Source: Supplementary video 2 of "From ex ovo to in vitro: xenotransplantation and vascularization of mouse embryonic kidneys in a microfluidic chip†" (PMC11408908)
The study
The authors place small PDMS microfluidic chips holding wild-type (CD1) mouse embryonic kidneys in fibrin gel with VEGF onto the chorioallantoic membrane (CAM) of chicken embryos cultured outside the shell, and test whether this can supply the tissue with blood vessels.

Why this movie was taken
It is a proof-of-concept test of Prototype A. Its base is a plastic membrane with two 1 mm openings facing the CAM; another 1 mm hole in the PDMS, at the centre of the middle channel, is the port for inserting the kidney. Lateral channels flank the gel-filled middle channel. Single-panel colour light microscopy of the living sample, with no fluorescent markers; red is natural colour, not a stain. The field of view differs between the start and end. Scale bar 100 µm. Days after placement, frame interval and playback speed are not stated.

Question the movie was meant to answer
What, if anything, can be seen of blood vessels and blood in the chip, is there any movement, and where is it relative to the kidney?

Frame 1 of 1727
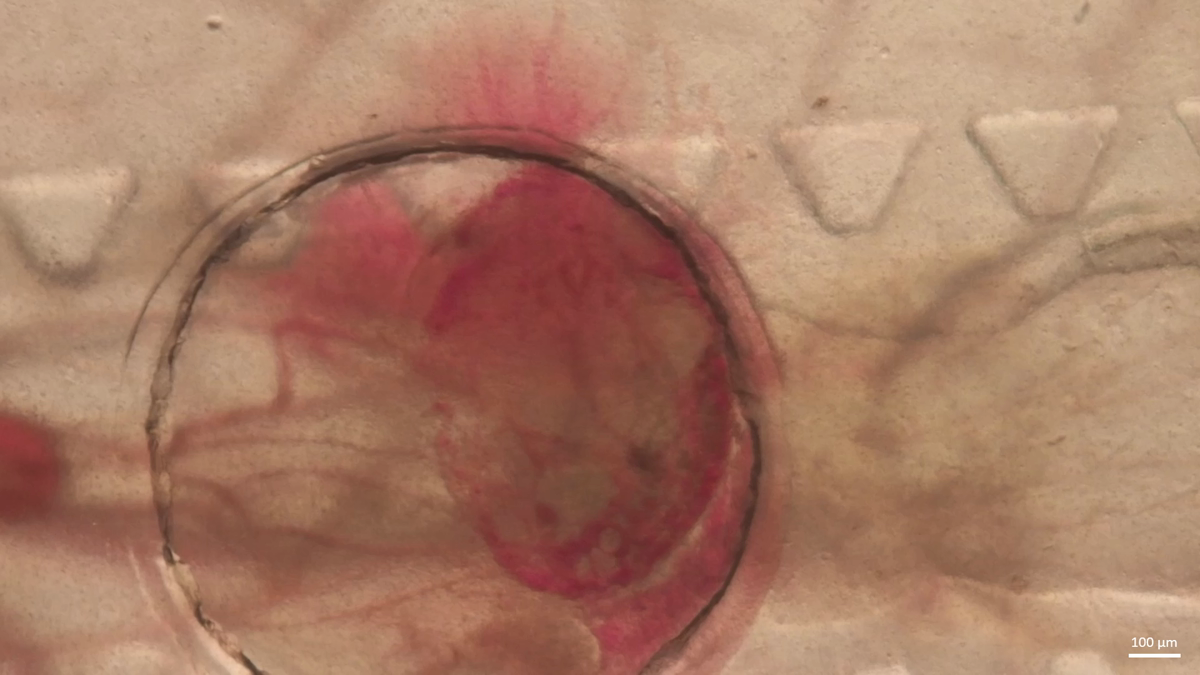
A mouse embryonic kidney has been given a chick blood supply to recruit. The CAM is the chick embryo's respiratory membrane, a dense capillary bed fed by arteries and drained by veins, with the embryonic heart driving nucleated erythrocytes through it. VEGF in the fibrin should draw endothelial sprouts up through the base openings; to perfuse the kidney, these must form lumens and join into a circuit with an inflow and an outflow, perhaps linking with the kidney's own endothelium. The experiment asks whether that happens.

Blood has already reached the chip. Haemoglobin, the natural absorber here, is concentrated in and around the large rounded mass against one side of the 1 mm port, probably the kidney, with its strongest signal along the margins. Branching, vessel-like strands run toward it across the port, and a fan of fine streaks extends beyond the rim toward the posts, either as small sprouts or as blood spreading through the gel. Broader, blurred trunks probably lie deeper, in the CAM. The pale tube in the channel away from the kidney shows little blood, so its identity is uncertain.

A single frame cannot separate perfused vessels from pooled or leaked blood, or place vessels inside rather than beneath the kidney. Moving erythrocytes would show flow.

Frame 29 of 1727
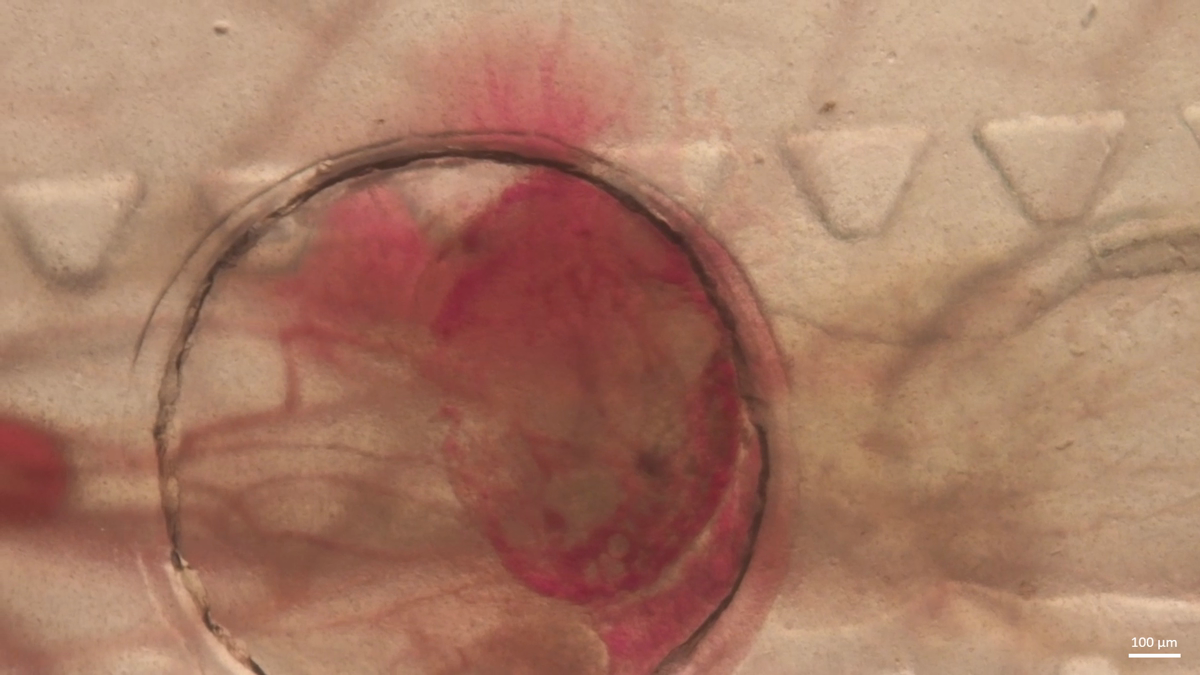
The blood cannot yet be judged as still or flowing, because the picture itself is held frozen for about the first 22 frames. The constant outline of the haemoglobin along the kidney's margin, in the patch beside it and in the fan beyond the rim is therefore no evidence of standing blood, nor of steady perfusion.

Only the last few frames carry information. In them kidney, strands, deeper trunks and PDMS posts all shift together by roughly 15–20 µm. Because the rigid chip moves with the tissue, this is not blood flow or kidney contraction. It could be the chip riding on a CAM moved by the embryo (in other chick cultures, body movements and amnion contractions do this), or simply the dish or stage moving. The blood pattern and the course of the strands are unchanged by it, so nothing bleeds or drains, but a few frames taken during a shift are too little to test for moving erythrocytes. Perfusion remains open.

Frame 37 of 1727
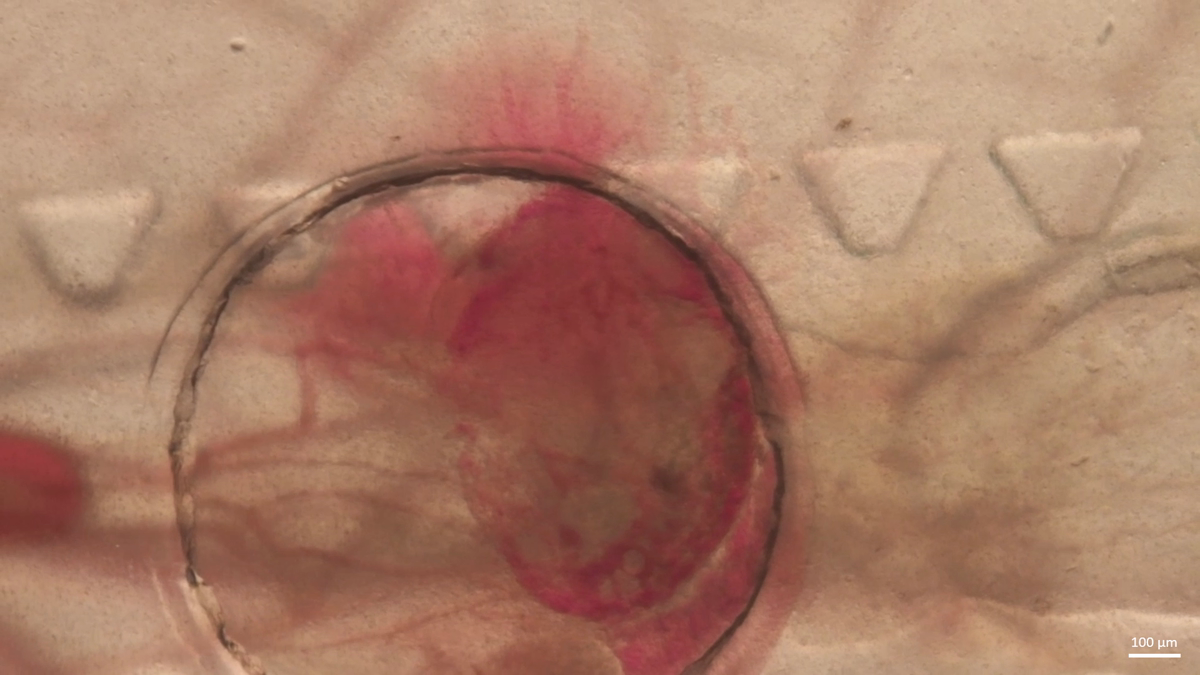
The whole preparation keeps moving, now by about 45 µm, while the blood stays fixed within it. Kidney, port rim, PDMS posts, strands and deeper trunks travel together, first mostly sideways along the channel and then increasingly across it. This continues the shift that began in the last interval.

A pulse of blood should widen or darken vessels relative to the rim, and a contracting tissue should deform against it. Neither is evident: the short cross-branch in the port keeps its junctions and calibre, and the haemoglobin along the kidney margin and in the neighbouring patch holds its outline. The driver is probably external to the vessels, either embryo or amnion movement carrying the CAM and chip, or a shifting dish or stage. A return stroke or rhythm would favour the embryo, but neither has appeared. So few frames, all taken during the move, cannot show whether erythrocytes pass along a strand.

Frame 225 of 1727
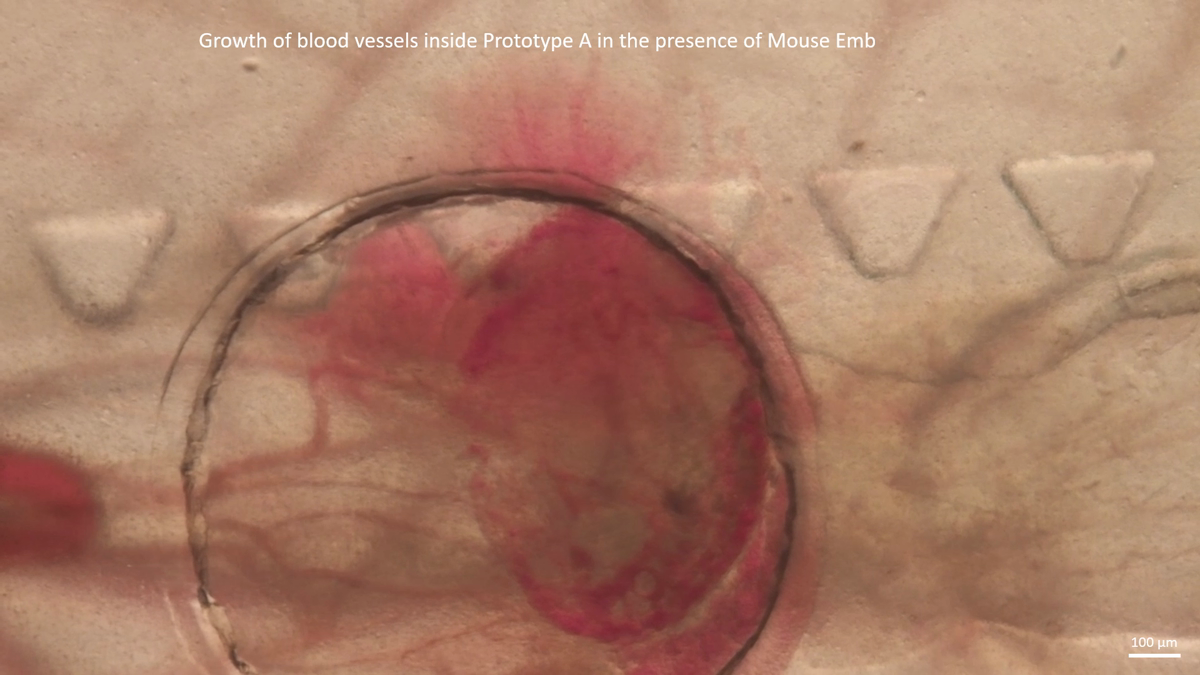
Chick blood is circulating through the port. The strands keep their form, yet inside them denser and paler stretches of the erythrocyte column travel steadily once the shared motion is allowed for. In two strands between the kidney's near margin and the rim they move away from the kidney, about 7–9 µm per movie frame, so these probably drain the kidney's side. A lower strand seems to carry blood the opposite way, toward the kidney and about three times faster, as an inflow would. The short cross-branch flickers along its length too, so it is a lumenised, perfused vessel rather than a streak of leaked blood.

Slower movement, about 3–4 µm per frame, follows a winding line within the kidney's upper outline, so blood also moves in the kidney or on its surface. The patch beside the kidney shows no comparable movement and may be pooled blood.

The preparation stays nearly still for about half the interval, then drifts about 40 µm along and 40 µm across the channel, with no regular beat. No strand lengthens.

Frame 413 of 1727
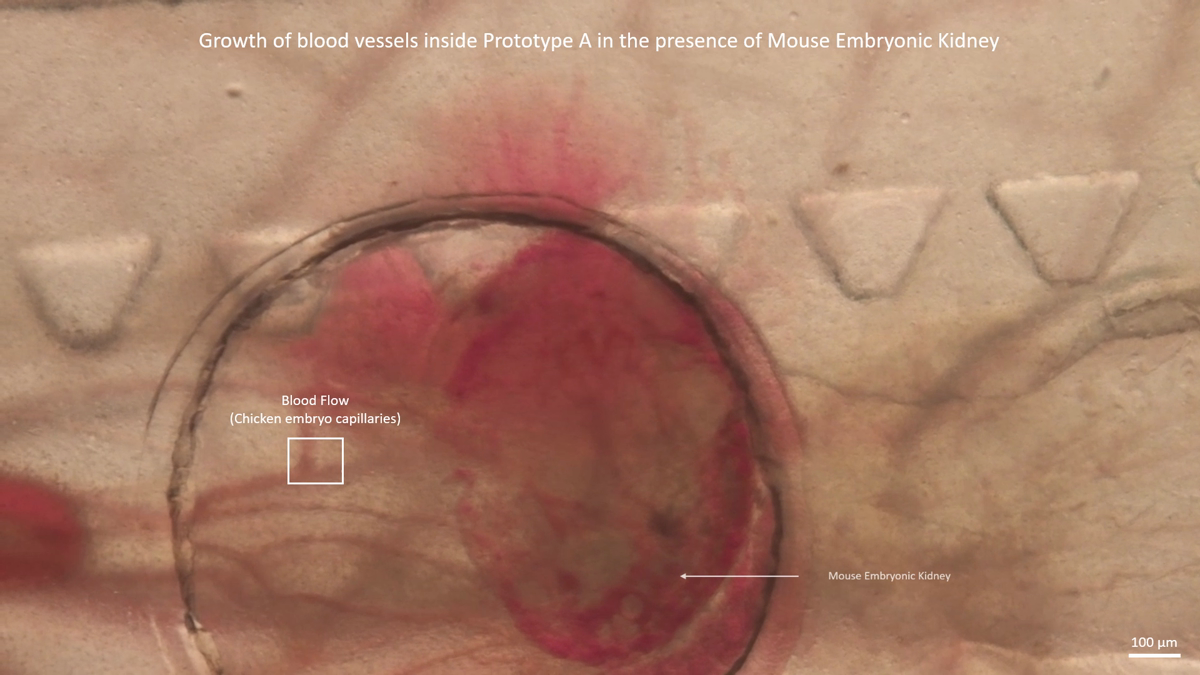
The authors' labels settle two identities: the rounded, blood-rich mass is the mouse kidney, as suspected, and the short cross-branch is where they report blood flow, in chick embryo capillaries. That branch joins two longer strands, so a pressure difference between them, set by the chick heart, could drive erythrocytes through it. It lies roughly 280–300 µm from the kidney's edge, so flow there shows chick circulation beside the kidney, not perfusion of the kidney itself.

The caption and box cover the marked branch late in the interval and prevent a fair reading of it, but two neighbouring strands go on carrying blood away from the kidney at about 6–9 µm per movie frame, so the label fits a network that is flowing. The winding line within the kidney's upper outline also keeps its slow movement, about 3 µm per frame. The blood along the kidney margin, the adjoining patch and the fan beyond the rim keep their outlines, while kidney, strands and chip again drift together by about 50 µm. Vessel depth, and any connection to kidney endothelium, remain unresolved.

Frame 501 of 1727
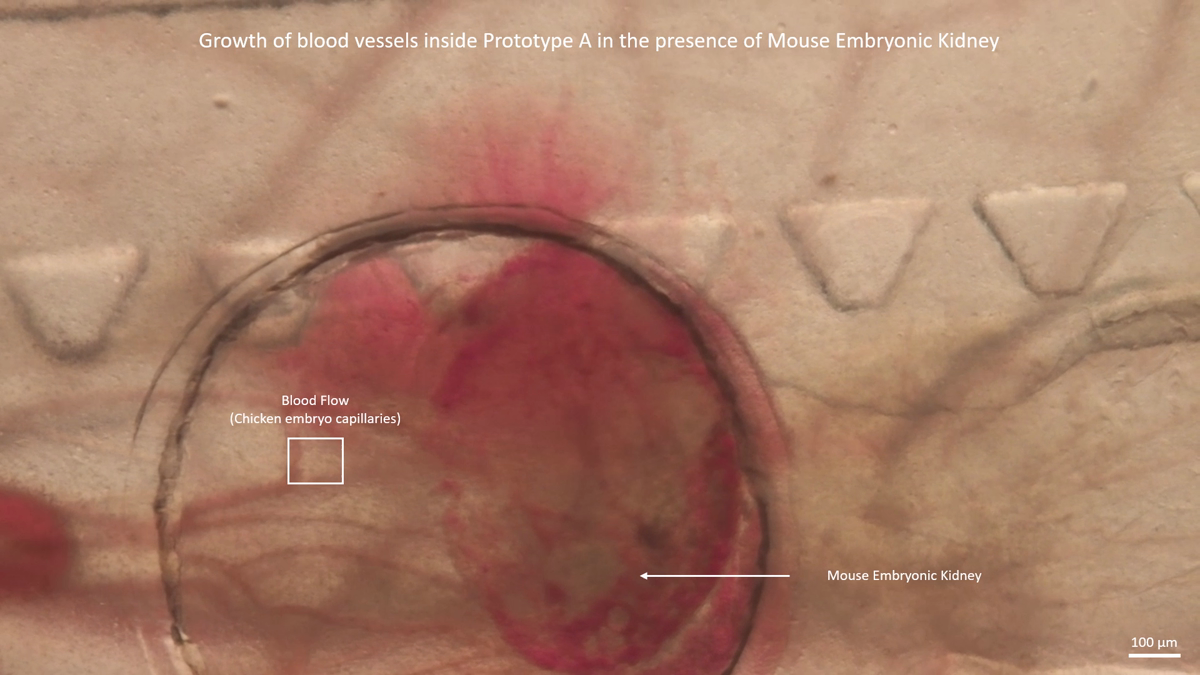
Blood keeps flowing through the port while the shared movement reverses. The two strands nearest the marked capillary still carry erythrocytes away from the kidney at their earlier pace, so the chick circulation does not falter as the chip shifts. Kidney, vessels and chip move about 20 µm along the channel, away from the marked capillary, pause, then come back through their starting point to about 15 µm beyond it, while also moving some 10 µm across the channel. This return modestly strengthens the case for embryo or amnion movement transmitted through the CAM, but one irregular reversal could still come from handling of the dish or stage.

The kidney behaves as passive cargo: its granular, haemoglobin-rich margin, paler interior and dark spot hold their spacing to the port rim, so it neither contracts nor visibly fills. The marginal blood may lie in vessels or be trapped at its surface. Meanwhile the marked capillary slides toward the edge of the stationary box, so brightness changes there cannot be read as flow.

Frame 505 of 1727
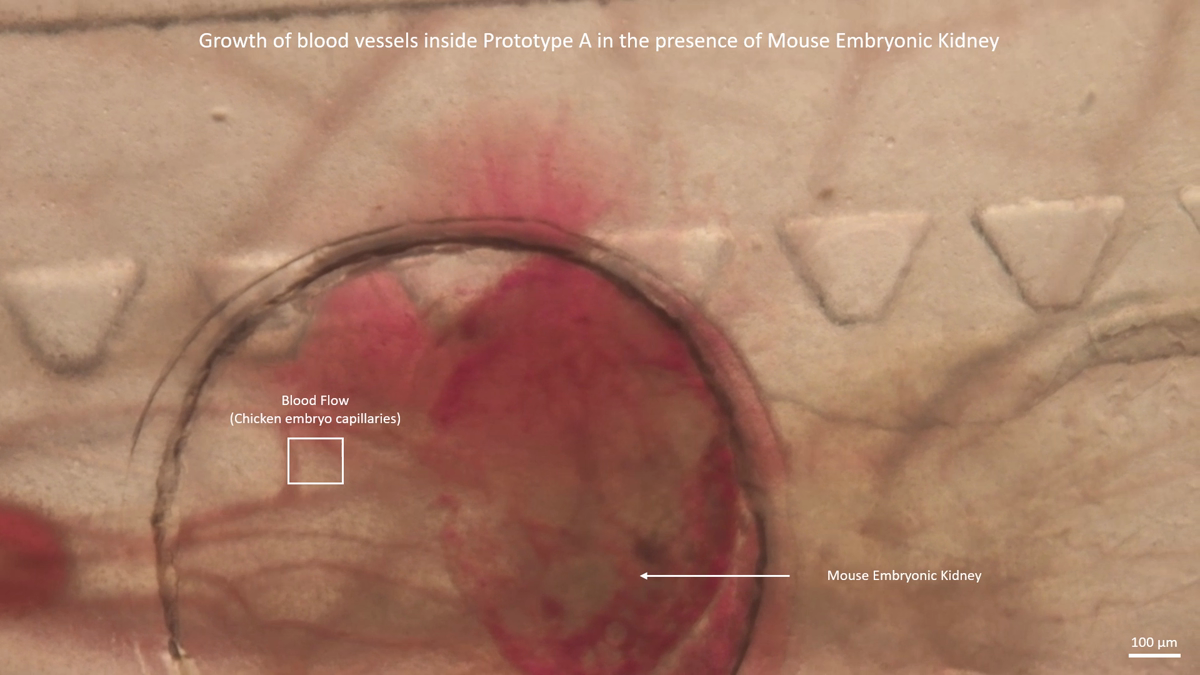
The circulation shows no change over these four frames; the whole preparation makes another quick move, about 25–30 µm across the channel and up to 10 µm along it. The kidney's dark spot, port rim, posts and deep trunk move by about the same amount, so the kidney neither contracts nor slides within the port. This step continues the across-channel movement of the last interval, so it adds nothing to the case for embryo over stage movement. The marked capillary has largely left its fixed box, and no erythrocytes are resolved passing along it.

The unchanging blood pattern does hint at depth. The patch beside the kidney has a straight side where it meets a post, and the fan beyond the rim emerges opposite the next gap between posts. This blood is therefore probably inside the chip, shaped by the PDMS and reaching into the lateral channel, rather than in the CAM beneath. Whether vessels contain it or it has leaked through the fibrin is still unresolved.

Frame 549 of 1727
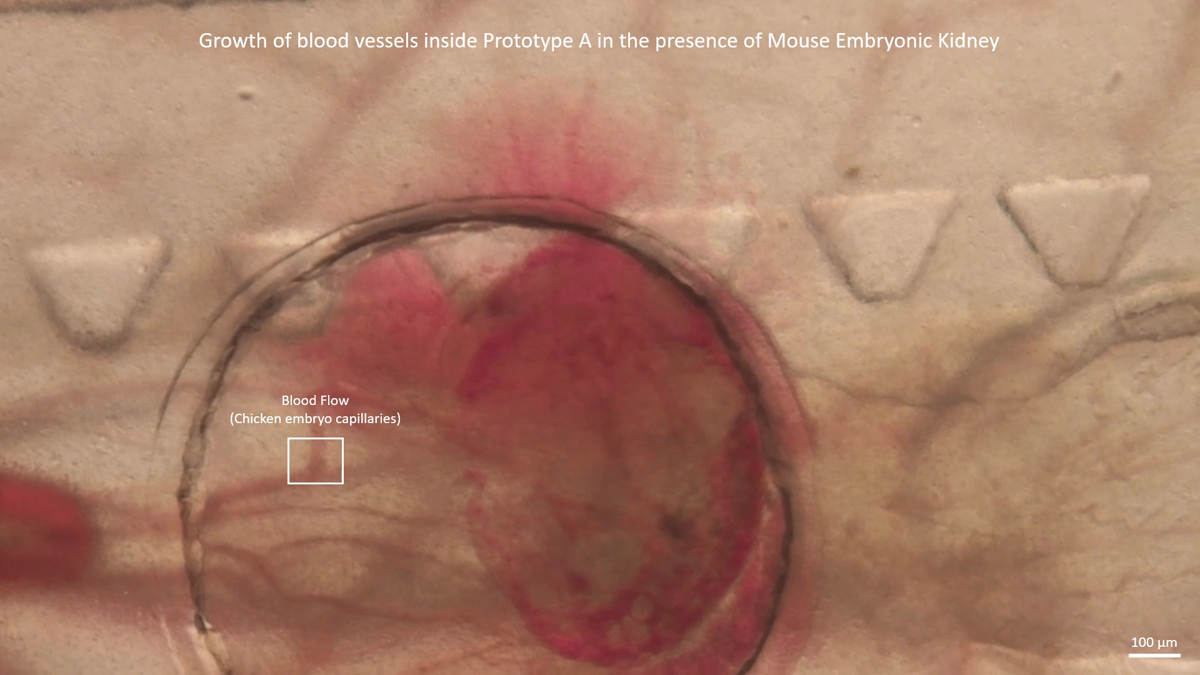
The chick blood flows on in the port without visible redistribution. While the preparation holds nearly still, the two strands between the kidney's near margin and the rim carry erythrocytes away from the kidney at about 7–10 µm per movie frame. Around that hold, kidney, vessels and chip move together: nearly 30 µm further across the channel and back again, about 50 µm along it, then another 30 µm across. The dark spot in the kidney, the port rim and the posts travel together, so the kidney neither pulses nor swells. Stop-start motion with a reversal fits either an embryo shifting beneath the CAM or repositioning of the dish.

The movement returns the short cross-branch to its marked box, still joined to its neighbour. It also exposes more of the kidney's far edge, where haemoglobin surrounds small pale islands. Those islands could be bloodless epithelial structures with blood around them, as tubules and capillaries are arranged in normal kidney, but erythrocytes lodged on the surface could look the same. Blood therefore extends along more of the kidney margin, without proof that it circulates there.

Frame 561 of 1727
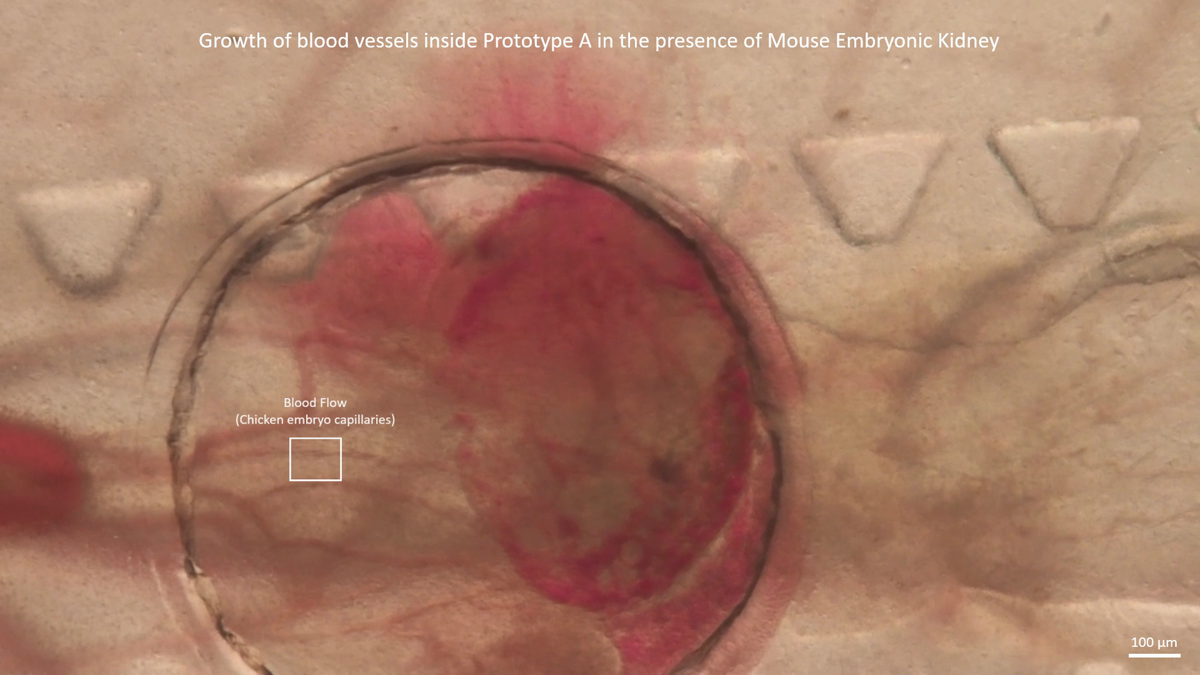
The chick blood keeps its pattern around the kidney, while kidney, vessels and chip make their largest shared move so far: about 110 µm across the channel and 25 µm along it, quickest midway. This uneven, one-directional glide, which brings more of the kidney into view, probably reflects an operator repositioning the dish. That weakens the case for embryo movement, though it cannot exclude it.

The move uncovers the course of the marked capillary. Its upper part, previously hidden by the caption, reaches a junction beside the blood-filled patch, where another strand heads toward the kidney. The vessel may therefore supply or drain the patch, but overlap at different depths would look the same. The capillary has left its box, and no erythrocytes are resolved within it.

More blood also appears between the kidney's far edge and the port rim, partly separated from the kidney by a pale seam. Some of this blood therefore lies outside the organ, beside a browner rounded mass of unknown identity.

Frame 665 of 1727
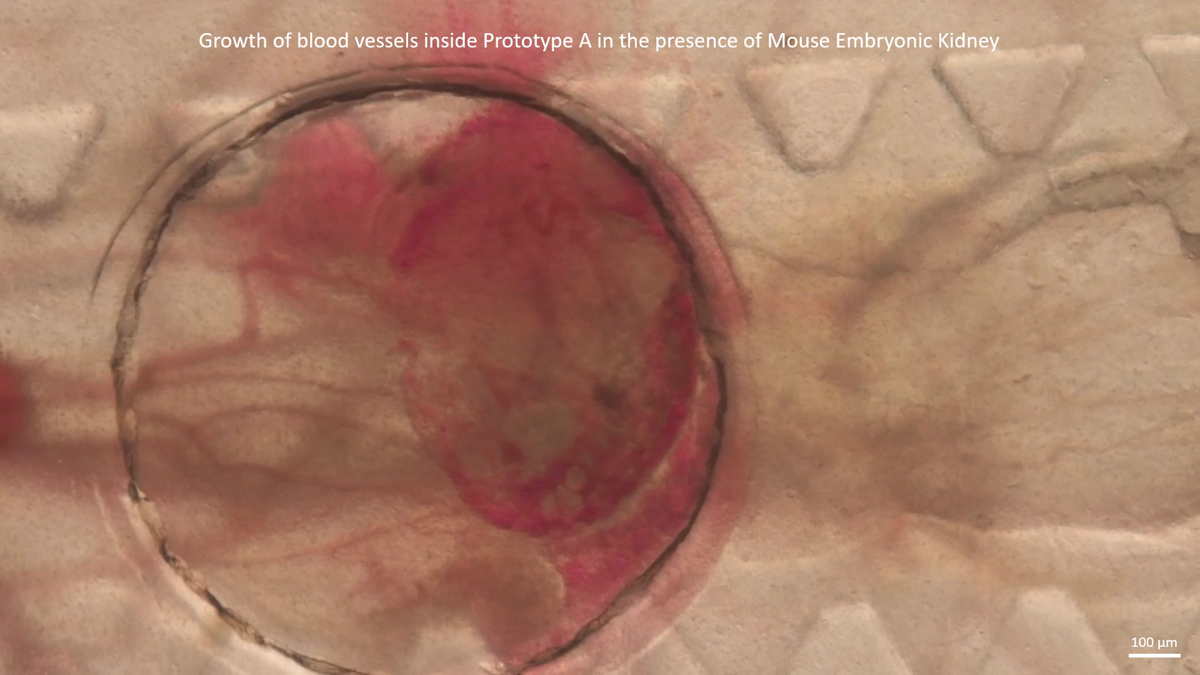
The chick blood circulates beside the kidney and apparently within its outline. During the near-still stretch a winding, blood-rich line in the kidney's upper part, which also becomes clearer, carries erythrocytes along its course at about 3 µm per movie frame, far slower than the strands outside. It is therefore a perfused vessel in or on the kidney, not a rim of trapped blood. In other work, dye injected into the chick circulation reached mouse vessels inside kidneys grafted on the CAM (PMC9277080), but whether this vessel is chick or mouse cannot be told.

The flow label has gone, and the branch it marked flickers along its length about five times as strongly as the blood at the kidney's edge, as a flowing vessel should. Two strands below it again carry blood away from the kidney.

Kidney, strands, deep trunk and posts then move together by about 140 µm across and 100 µm along the channel, mostly at the end, further favouring an operator repositioning the dish. The neighbouring brown mass, now seen more fully, contains little obvious haemoglobin.

